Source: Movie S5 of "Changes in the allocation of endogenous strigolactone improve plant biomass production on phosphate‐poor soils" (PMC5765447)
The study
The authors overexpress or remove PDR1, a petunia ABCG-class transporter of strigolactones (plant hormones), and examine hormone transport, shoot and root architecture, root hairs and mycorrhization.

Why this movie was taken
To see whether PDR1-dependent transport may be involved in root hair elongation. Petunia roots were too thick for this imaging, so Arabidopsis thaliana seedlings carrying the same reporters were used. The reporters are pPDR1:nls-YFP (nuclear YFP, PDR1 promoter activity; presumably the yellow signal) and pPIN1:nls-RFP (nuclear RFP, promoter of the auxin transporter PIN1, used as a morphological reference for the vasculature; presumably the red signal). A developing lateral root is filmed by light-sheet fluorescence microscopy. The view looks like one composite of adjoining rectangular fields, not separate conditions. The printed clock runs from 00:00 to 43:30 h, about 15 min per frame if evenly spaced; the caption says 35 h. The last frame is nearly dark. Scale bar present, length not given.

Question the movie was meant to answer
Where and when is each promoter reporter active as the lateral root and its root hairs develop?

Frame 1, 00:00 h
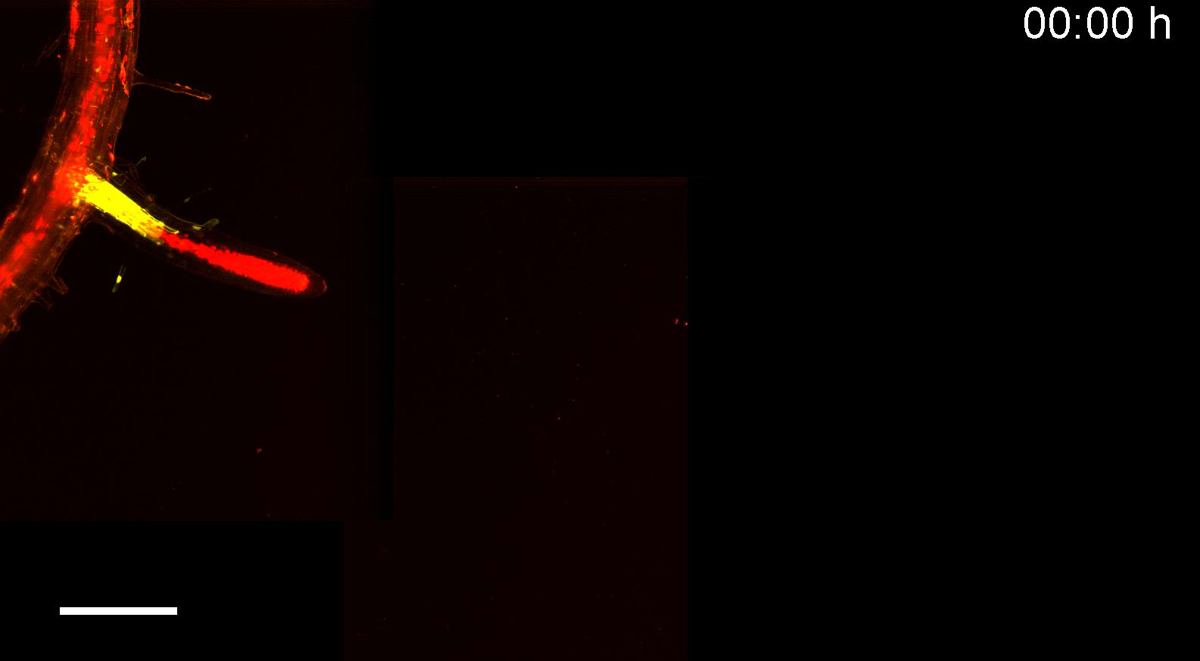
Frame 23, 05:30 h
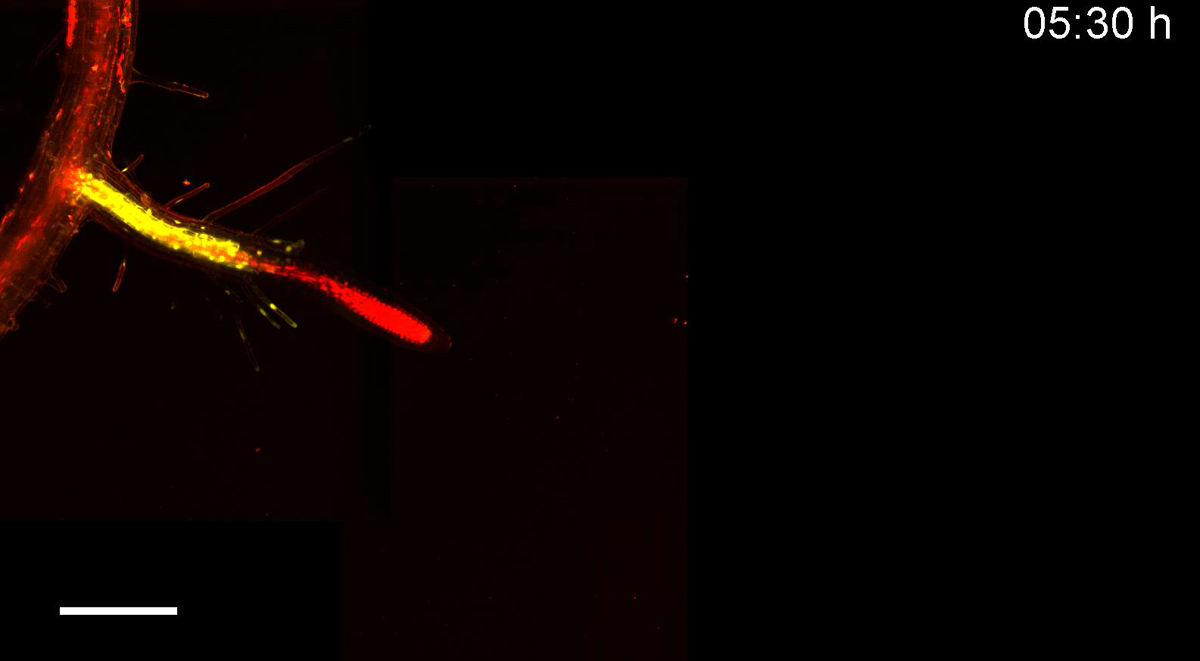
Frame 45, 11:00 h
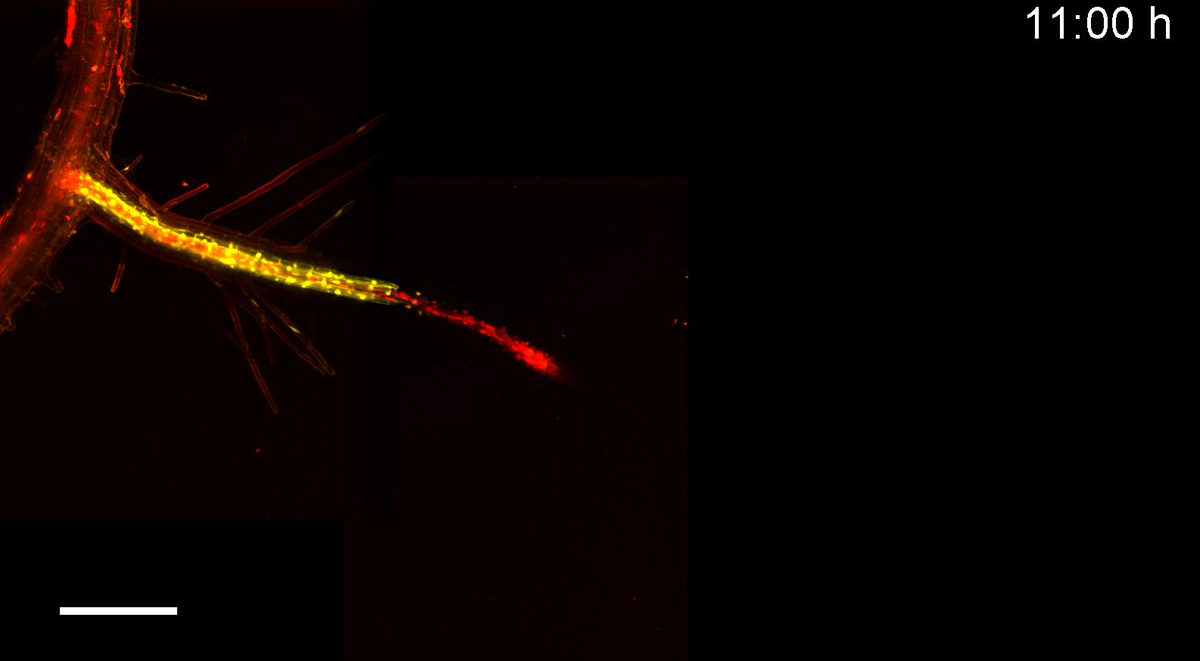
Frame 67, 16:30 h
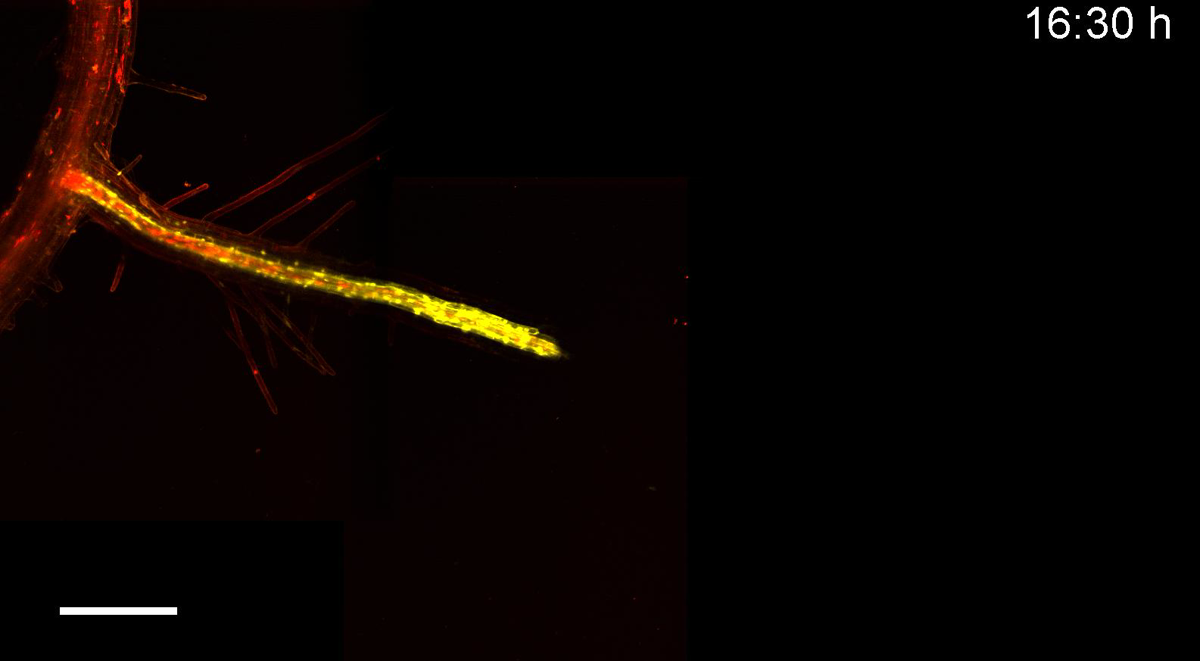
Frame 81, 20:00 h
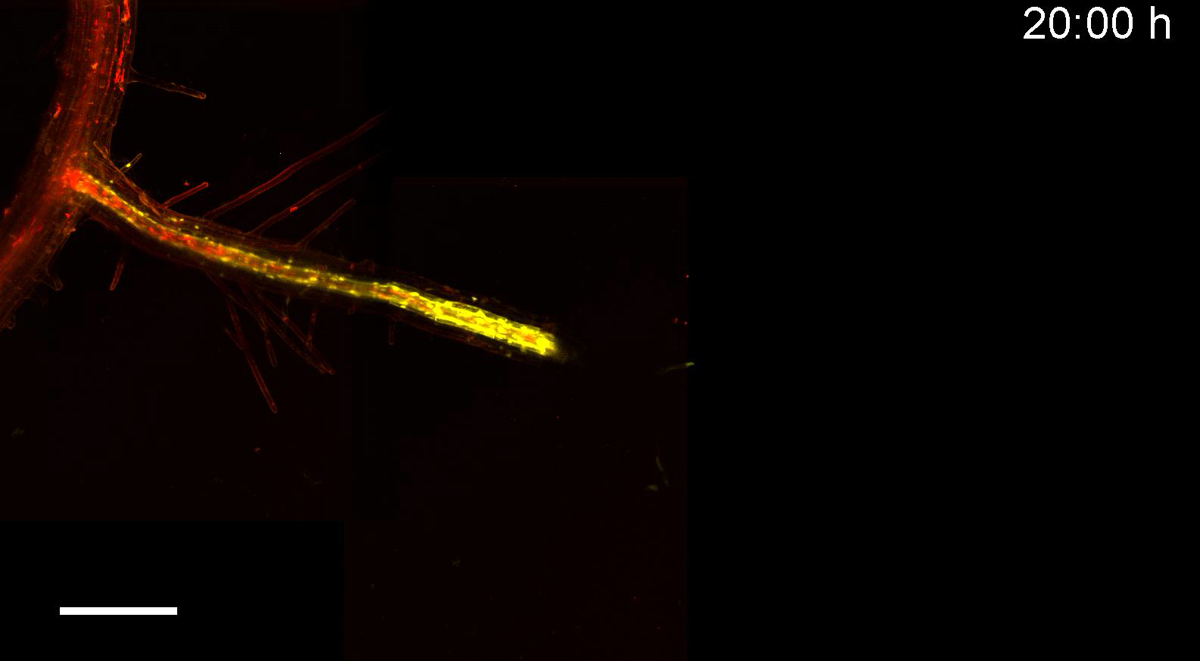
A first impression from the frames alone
PPDR1 switch-on follows tip passage by a delay of several hours, while its distance from the tip more than doubles. The front does not keep a fixed distance from the tip. By rough reading of the contact sheets, the gap is a little over one scale bar at 00:00, about two at 08:30-09:45 and about three at 20:15, as the root speeds up. The delay between the tip passing a place and pPDR1 arriving there varies less: about 6.5-7.5 h for tissue the tip passed in the first 8.5 h, and about 4.5-5 h for tissue it passed at 20:15-21:45. The front's speed thus partly replays the tip's earlier speed, and the front keeps advancing while the meristem is out of view. Inference: each cell probably reads its time since leaving the meristem, or its exit from elongation, rather than its distance from a signal at the tip. The shorter later delay suggests the timer is not perfectly fixed. This goes beyond the notes, which link activation to elongation exit but do not compare clock with distance.

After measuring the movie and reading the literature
Transporter promoter switches on near end of stretching
In one Arabidopsis side root that was speeding up, a hormone-transporter promoter switched on three times farther behind the tip but still about five to eight hours after the tip had passed, close to where the tissue stops stretching, although the movie cannot say whether stopping or elapsed time is the trigger.

What is missing comes first. No single cell was followed from the meristem to first YFP, growth was not altered, and there is one root. The trigger is therefore untested.

In a growing root, cells leave the meristem, stretch, stop, and then make hairs. The first reader noticed that pPDR1 does not switch on at a fixed distance behind the tip. That holds. On a straightened kymograph the gap between tip and YFP front rises from 1.2 scale bars to 2.2 at 10.5 h and 3.2-3.6 at 20-22 h, threefold at 3 of 3 thresholds. The delay between the tip passing a place and YFP arriving varies less: 8 h for the stalled tip at the start, then 6-7.75 h, then 5.25 h late. A replay of the tip's path delayed by 6.5 h fits the early front within 13 px, but the late phase needs 5.25 h. So it is not one fixed clock, and the late value is effectively a single measurement.

The offered explanation combined a clock with exit from elongation. Red nuclei stream, slow and come to rest near the YFP front. In 40 of 40 measurable frames tissue moving faster than 10 px/h lay ahead of the front, and in 34 of 40 at 5 px/h. The front scatters 23 px about that boundary, against 82 px about a fixed tip distance. The front thus sits close to the end of elongation.

Several measurements limit this. The share of the gap increase due to a longer moving zone is 49-112% depending on how its end is defined. With relative cut-offs the front falls further behind in the fast phase. A pure time law (5.25 h times tip speed) fits equally well, and in frames 28-42 alone all rules tie. Backward tracking gives 6.0-6.5 h since the bright-red zone for seven early onsets, but 3.75-5 h for the four before them and 5.5-6.25 h for two late ones. One-hour matching cannot order arrest and YFP. YFP maturation adds an unknown lag.

The paper uses this movie for root hairs: Fig. S7 shows stills and a hair-by-hair timing chart, with no front, distance or growth rate. Activation at hair initiation already implies activation near the end of elongation. The scaling is ordinary: elongation-zone length correlates with growth rate at r = 0.93 across inbred lines, and Timer, Ruler and Sizer rules have been compared. The other movies are X-ray scans. What remains new is a measurement for one reporter in one root. Following single cells in a tip-tracking field at different growth rates would separate age from arrest.

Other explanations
1. Fixed distance from the tip: rejected over the whole movie for this root (gap triples), though not distinguishable in frames 28-42 alone. The lost tip and stage reset at frame 82 do not create it: the gap already rises 1.9-fold in frames 7-37. Depth tilt makes projected gaps lower bounds (inference).
2. A cell clock since meristem exit, independent of elongation arrest: about 20%. For: the time law fits as well as standstill; back-tracking gives 6.0-6.5 h since leaving saturated red in 7 of 7 early onsets at 9-15 h. Against: 3.75-5.0 h in 4 of 4 measurable onsets at 5-8 h, and 5.5 and 6.25 h in the 2 measurable late ones; delay falls from 8 to 5.25 h. The red edge is display-dependent and early flow is least sure. A Timer or Sizer that ends elongation, with pPDR1 downstream, gives the same picture.
3. YFP maturation and build-up after earlier promoter activity: an unknown lag, not excluded; it would make part of the delay constant.
4. Display threshold or saturation: rejected for the trend, threefold at 3 of 3 thresholds.
5. Diel change or recovery from mounting as the cause of acceleration: possible; does not decide the rule.

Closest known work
Nearest: PMC5787709 (opened), Sizer model of Arabidopsis root differentiation. It tests Ruler, Timer and Sizer rules for ending elongation, citing Beemster & Baskin 1998 for the fixed-time idea, and favours a Sizer in wild type. Same question; differs in using populations of primary roots and cell lengths, no pPDR1 reporter, not one lateral root over time.
PMC11085590 (opened): elongation-zone length correlates with elongation rate, r = 0.93 across inbred lines. Same scaling, between genotypes.
PMC4875938 (opened): same Arabidopsis reporters, static; pPDR1 outside the stele; no timing.
PMC5765447 (source, opened).
PMC10671601, PMC5824961, PMC3120859: search hits only, not opened.
Left as new: only the measured front-to-tip scaling and delay of pPDR1 in this one root.

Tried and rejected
Withdrawn from the first version: the single figure that 87% of the gap increase is a longer moving zone, because it ranges from 49 to 112% with the cut-off. First per-position lags from the flow fit failed in the first hours and at the field edge (3-5 h, or negative). One-hour displacement matching was noisy. Delays of 9.75-11.25 h are field-edge artefacts. The front's plateau at frames 86-90 is at x about 813-836, away from the tile seam near x 715-735 (seam read from the frames), but the front at frame 82 (x = 749) is close to it. No two consecutive frames of the 175 are identical (minimum difference 0.21); the largest jump is frame 82, the stage reset, with smaller ones at 140-141 after the frames used.

